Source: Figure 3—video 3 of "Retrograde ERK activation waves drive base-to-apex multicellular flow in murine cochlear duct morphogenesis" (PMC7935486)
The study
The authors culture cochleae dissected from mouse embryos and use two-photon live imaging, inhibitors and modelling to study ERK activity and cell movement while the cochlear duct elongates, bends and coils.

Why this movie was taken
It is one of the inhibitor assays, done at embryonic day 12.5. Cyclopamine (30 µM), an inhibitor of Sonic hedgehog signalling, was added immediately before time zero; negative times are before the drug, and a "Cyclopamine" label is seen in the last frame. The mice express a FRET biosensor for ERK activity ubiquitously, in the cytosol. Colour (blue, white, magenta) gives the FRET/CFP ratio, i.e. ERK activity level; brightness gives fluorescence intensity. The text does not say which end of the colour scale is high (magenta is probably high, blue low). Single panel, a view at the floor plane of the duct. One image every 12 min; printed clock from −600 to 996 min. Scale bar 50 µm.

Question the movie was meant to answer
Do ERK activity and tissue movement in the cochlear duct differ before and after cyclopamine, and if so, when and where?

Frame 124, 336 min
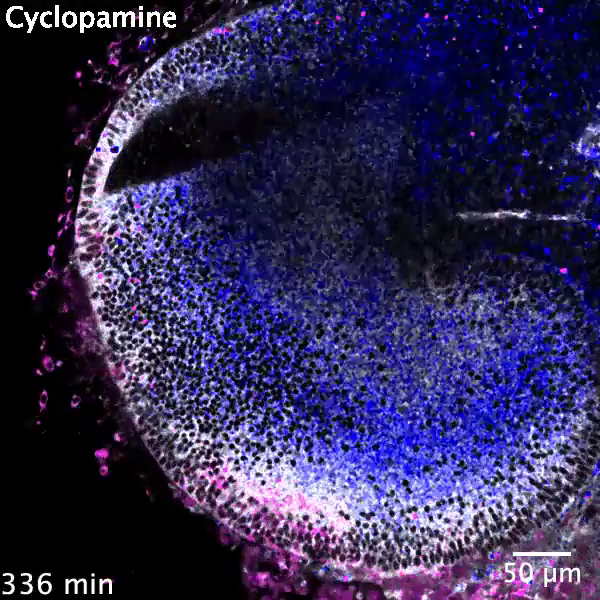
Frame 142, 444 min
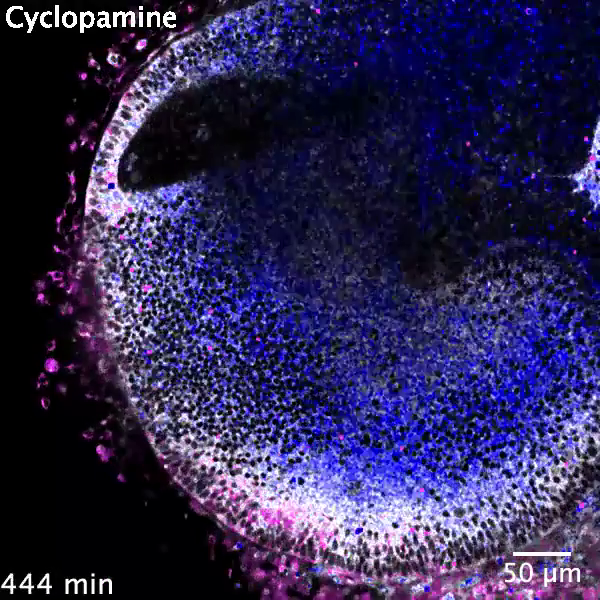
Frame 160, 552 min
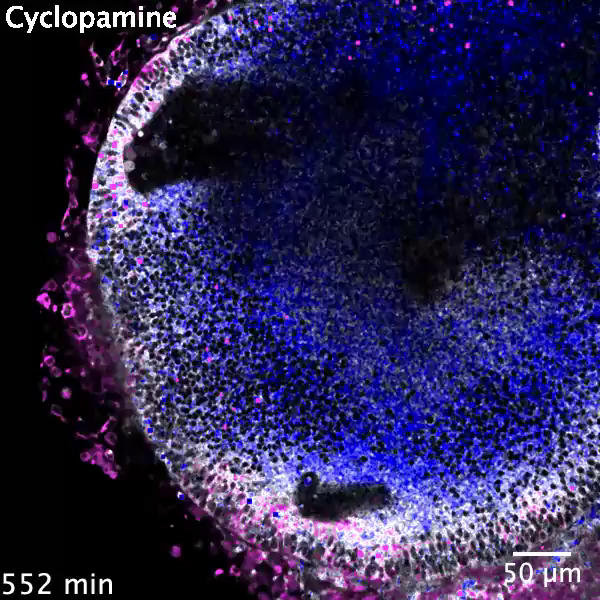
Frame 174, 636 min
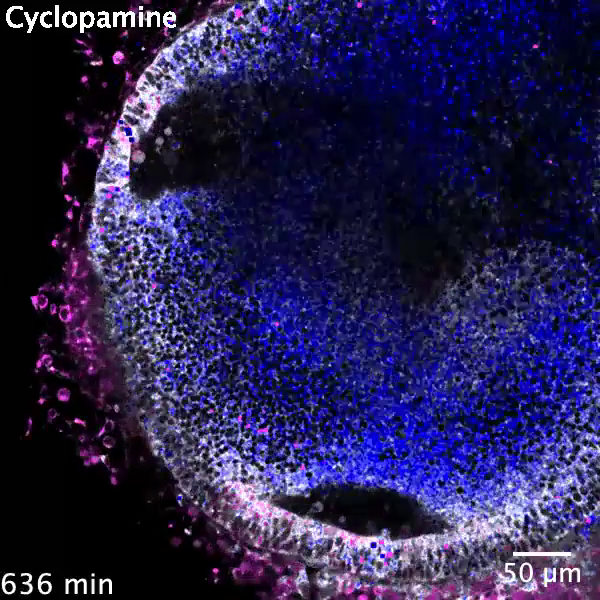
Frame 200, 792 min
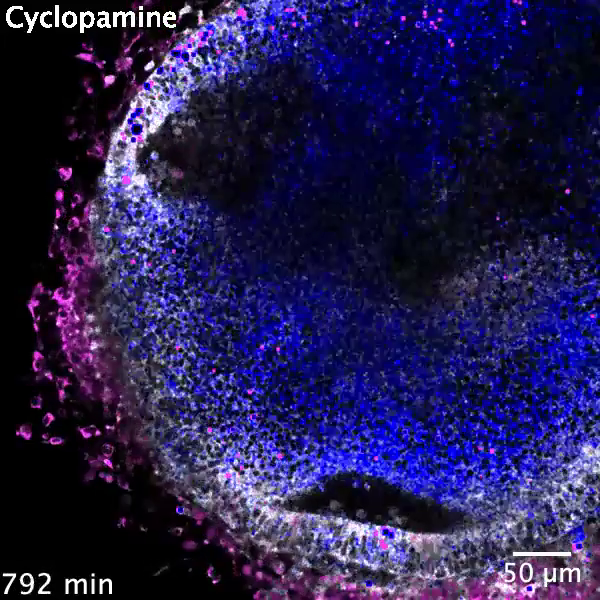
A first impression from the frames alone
Baseward ERK pulse advance and tipward cell flow fail in the same window. Seen: rim cells slow from about 10-12 um/h (444 min) to 8-10 (552 min), 4-5 (636 min) and about 2 (792 min). The newest high-ratio rim patch drifts baseward until about 540 min, peaks in place at about 564-612 min, flares weakly in place at about 660-684 min, and no later patch appears. Inference: ERK relay and flow may be one mechanochemical loop that loses propagation below a threshold flow, leaving ignition without spread. The stationary last flare is the unusual part, because cells can still switch ERK on but do not pass it to baseward neighbours. A delayed effect of Hedgehog loss, culture ageing, phototoxicity and section drift all remain possible.

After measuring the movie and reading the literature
ERK waves and cell flow fade after cyclopamine
In the one cyclopamine movie available, ERK waves along the edge of a mouse cochlear duct and tipward cell movement both fade over about ten hours, as the paper largely reports; which fails first, and whether the last flare truly stood still, could not be resolved.

Which fails first, ERK waves or cell flow, cannot be settled from this movie. The tests that would decide it (vehicle explants, the second cyclopamine sample, the 3D stacks) could not be run, and the one timing test I could run came out unresolved.

In the growing cochlear duct, ERK waves run from tip to base along the outer side while cells flow towards the tip. The first reader proposed that after cyclopamine both fail together and that the last ERK flare lights up but cannot spread.

In 1 of 1 cyclopamine movie, the shared decline is seen. Rim cells moved at about 23 um/h just after the drug, 9-11 at 396-468 min, about 7 at 612 and near zero from 648 min. The reader's window is only the tail of this. Waves travelled baseward in 4 of 4 non-overlapping windows up to 384 min, including two after the drug, and in 0 of 2 after 576 min. Between 384 and 576 min, where the claimed stall lies, the direction depends on how slow trends are removed. My own first impression that waves stop before flow does is therefore withdrawn.

The untreated duct differs: baseward waves in 6 of 6 windows to 1,152 min. It is one movie, not a vehicle control, and ends just before the equivalent time of arrest, about 1,240 min.

The stationary flare is weak. A cavity, probably the lumen, opens beside it in the same frames. A guided track still creeps baseward, and the 660-684 min flare is at noise level in the mid band, with one later blob in the outer band. Cells were moving through the patch at 8-10 um/h, so a fixed patch was still being handed to new cells. Only one more pulse was due before the movie ended.

The cause is untested. The threshold-loop idea is not excluded: in the untreated duct, flow rises before and peaks with the ERK wave at 5 of 5 positions, as the paper's feedback model expects. But a general decline gives the same picture, and the floor ratio was falling before the drug, from 0.83 to 0.66.

The paper reports the main result: 62% less flow with ERK inactivation 8 h after cyclopamine, plotted in Figure 3J for flow. It shows no wave plot after the drug. Non-propagating states are known in theory. What remains new is a one-duct description that waves persist for about six hours after cyclopamine and are no longer coherent by about ten.

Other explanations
1. Section shift or cavity opening creates the apparently fixed last flare (about 50% for that flare only). For: cavity appears beside it in the same 504-552 min interval, and waves are helical, so one plane can lose one. Against: flow had already halved, and cavity-free rim also lacks clear baseward travel after 576 min.
2. Culture ageing or phototoxicity as main cause (about 25-30%). For: pre-drug ratio decline; blue blobs in the rim late on. Against: untreated duct active to 1,152 min; flow rising up to drug addition.
3. Mechanochemical relay losing propagation below a threshold flow (about 10%). For: in the untreated duct, local flow is low (0.8-5.3 um/h) 240 min before the second ERK wave, reaches 12-21 at 60 min before and 12-22 at its peak, in 5 of 5 positions, so wave and flow arrive together; the paper's model supports feedback. This reverses an argument I made earlier from a check, that low flow ahead of a wave speaks against a threshold; I withdraw it. Two lag values there (-9.7, -6.7; also -14.1) are tracking errors or outliers. Against: a shared decline gives the same picture; the order of failure is unresolved; no perturbation separates ignition from spread.
4. Frame of reference (contributes). Cells still moved tipward at 8-10 um/h at 504-576 min, so a patch fixed in space was still being handed to more basal cells; it is not proof of lost relay.
5. Too short a wait (contributes). Tip ignitions near 144 and 480 min imply only one more pulse, about 820 min, before 996 min.

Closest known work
PMC7935486 (opened): nearest, the source itself. Same movie, same late fall in flow with ERK inactivation, and the same proposed ERK-flow feedback. What is left as new: only a kymograph-level description that baseward waves continue for about 6 h after cyclopamine and are no longer coherent by about 10 h, in one duct.
PMC12395394 (opened, passages): theory of stretch-triggered contractility with a strain threshold; no-propagation states arise when neighbour strain relaxes too fast. Same idea of activation without spread; no cochlea, no flow-speed threshold.
PMC8548211 (opened, passages): knocking out four EGFR ligands markedly suppresses ERK waves in MDCK sheets; different cause and system.
PMC4337632 (abstract only): spreading ERK activity in mouse skin.
PMC7806262 (abstract only): altered Shh signalling and short cochlear ducts in ciliopathy mice; its abstract mentions no ERK.
Hino 2020 and Boocock 2021, cited by the source for the loop, were not opened.

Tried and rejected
My earlier claim that wave travel is lost before flow stops: it rested on overlapping windows and fails with non-overlapping windows and other detrending widths. My earlier argument that low flow ahead of control waves speaks against a threshold: flow rises before each ERK peak, so dropped. First control tracking had a wrong scale bar and windows straddling the black edge; redone. Raw peak position is dominated by a constant bright zone at 90-105 deg after 250 min. Ridge tracking of the last two pulses is too weak to separate creep from arrest. The magenta-dot count missed late dots visible by eye, so is not used.

